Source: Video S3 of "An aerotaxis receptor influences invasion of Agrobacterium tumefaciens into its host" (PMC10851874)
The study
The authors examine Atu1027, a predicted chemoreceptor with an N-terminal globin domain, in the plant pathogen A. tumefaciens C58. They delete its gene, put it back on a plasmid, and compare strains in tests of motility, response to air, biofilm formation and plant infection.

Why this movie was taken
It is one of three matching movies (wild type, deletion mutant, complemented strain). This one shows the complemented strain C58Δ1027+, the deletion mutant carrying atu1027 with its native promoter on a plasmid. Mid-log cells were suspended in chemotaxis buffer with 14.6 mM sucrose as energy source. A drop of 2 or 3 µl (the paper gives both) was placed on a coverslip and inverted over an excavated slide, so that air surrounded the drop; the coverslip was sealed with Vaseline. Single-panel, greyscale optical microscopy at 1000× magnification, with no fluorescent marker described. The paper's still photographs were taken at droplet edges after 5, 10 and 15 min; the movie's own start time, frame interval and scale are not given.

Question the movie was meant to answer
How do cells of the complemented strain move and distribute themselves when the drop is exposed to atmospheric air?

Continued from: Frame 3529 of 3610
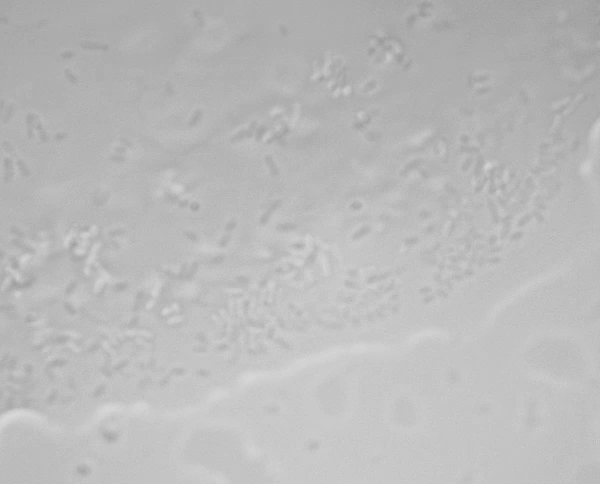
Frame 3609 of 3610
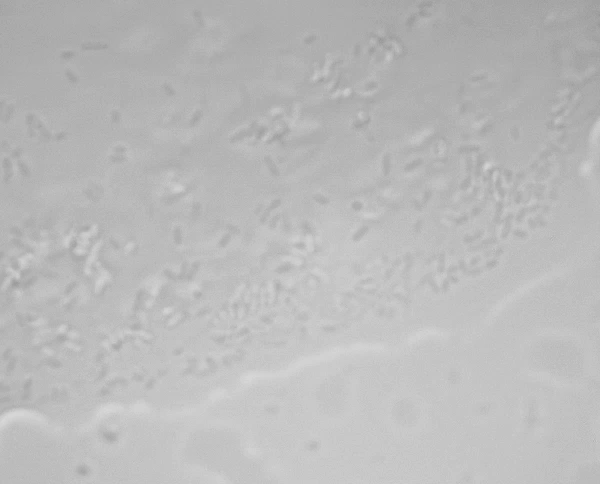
The rim swimmers end as they began: concentrated just inside an outer limit that holds while its occupants turn over. The compact middle group opens into a line, then into loose scattered cells that fill much of the gap to the far patch, which itself repacks densely. Cells nearer the margin than the inland rank thin out, but the rank keeps its side-by-side core, so a few attached rods probably anchor it while its added depth was passing traffic.

The small fixed group sheds neighbours and leaves a few rods in place, again favouring brief contacts around an attached core. One of the two round inland bodies has not moved. The other, beside a fixed clump, becomes rod-shaped at the same spot near the end and then dims, as a cell that had stood on one pole and tipped over would; replacement by another cell is possible. The long rod ends with close parallel neighbours; division is not evident.

Across the movie, complemented cells stay mobile and crowded near air without net advance or retreat. Oxygen preference and confinement in thin liquid remain inseparable here, and how the band first formed was not recorded.

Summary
Agrobacterium cells probably swim with flagella biased by chemoreceptor signalling, while respiration and air entry at the rim could create an oxygen gradient; sucrose fuels both. No frame interval is given, so times are frame numbers; each image is held for about 13 file frames, leaving some 277 distinct views. At frame 1 the complemented cells were already crowded just inside the probable drop margin, behind a nearly empty strip. By frame 337 stationary cells were distinct from relocating ones, and the crowd had spread into an uneven band. From frame 609 to 3609 the band stayed near steady state: cells formed chains, knots and patches that dissolved, while its outer limit moved by only a small fraction of a cell length. Brief ring-like knots appeared, for example around frames 1209–1337. Side-by-side rods were present in one patch by about 1070; from about 1700 an inland rank there persisted to the end, becoming irregular and partly shifting around 2350–2500. Interior clumps kept their places without clear growth, although some slowly rearranged internally, and most followed contacts proved temporary. Local swimming, collisions and a few attached cells probably shaped the traffic, though flow may contribute.

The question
Partly answered. Many complemented cells keep relocating, while others stay attached, and the population remains concentrated in a band near the air interface, just short of the margin. Frame 1 shows the crowding already present; frames 337–609 show turnover; frames 1209, 1937, 2665 and 3609 show different local arrangements behind nearly the same outer limit. There is no net advance toward air or retreat from it. The movie does not show how the band formed, measure oxygen or resolve individual paths, so attraction to oxygen cannot be separated from confinement in thin liquid. In the matching movies, sampled at nearly the same image spacing, wild-type cells also line the margin, in a thinner fringe with less turnover, whereas the mutant shows scattered groups, little turnover and no continuous band. This fits a restored response, but one drop per strain, with unequal cell density, cannot establish that Atu1027 is the cause; the complemented drop was even busier than the wild type.

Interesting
First, rods line up side by side in one patch, and a rank persists there from about frame 1700 to 3609 while loose cells turn over around it. Attached rods may template passing swimmers. The persistence is clear; anchoring is moderately likely. Tracking individual cells, labelling the polar adhesin with lectin, and using adhesin-deficient mutants would test it.

Second, cells follow a sharp, smooth outer limit, sometimes in single file (frames 609, 825, 2073, 2665). The limit is well supported; its cause is not. Its sharpness, about one cell length, and its stability while crowds come and go favour thin liquid over an oxygen level. Replacing air with nitrogen should shift an oxygen-set limit, but not one set by liquid depth. Non-flagellated mutants and passive beads would expose effects of flow and geometry.

Third, many contacts with fixed interior cells reverse: a rod held beside one around frames 1485–1675 had left by about 1700. A round body seen from 3473 turned rod-shaped at the same spot by 3585, as a cell held by one pole might when it tips over. Cells may touch before committing to attachment. Reversal is fairly certain, its role is not. Comparing residence times in wild-type, adhesin and atu1027 mutants would show what controls commitment.

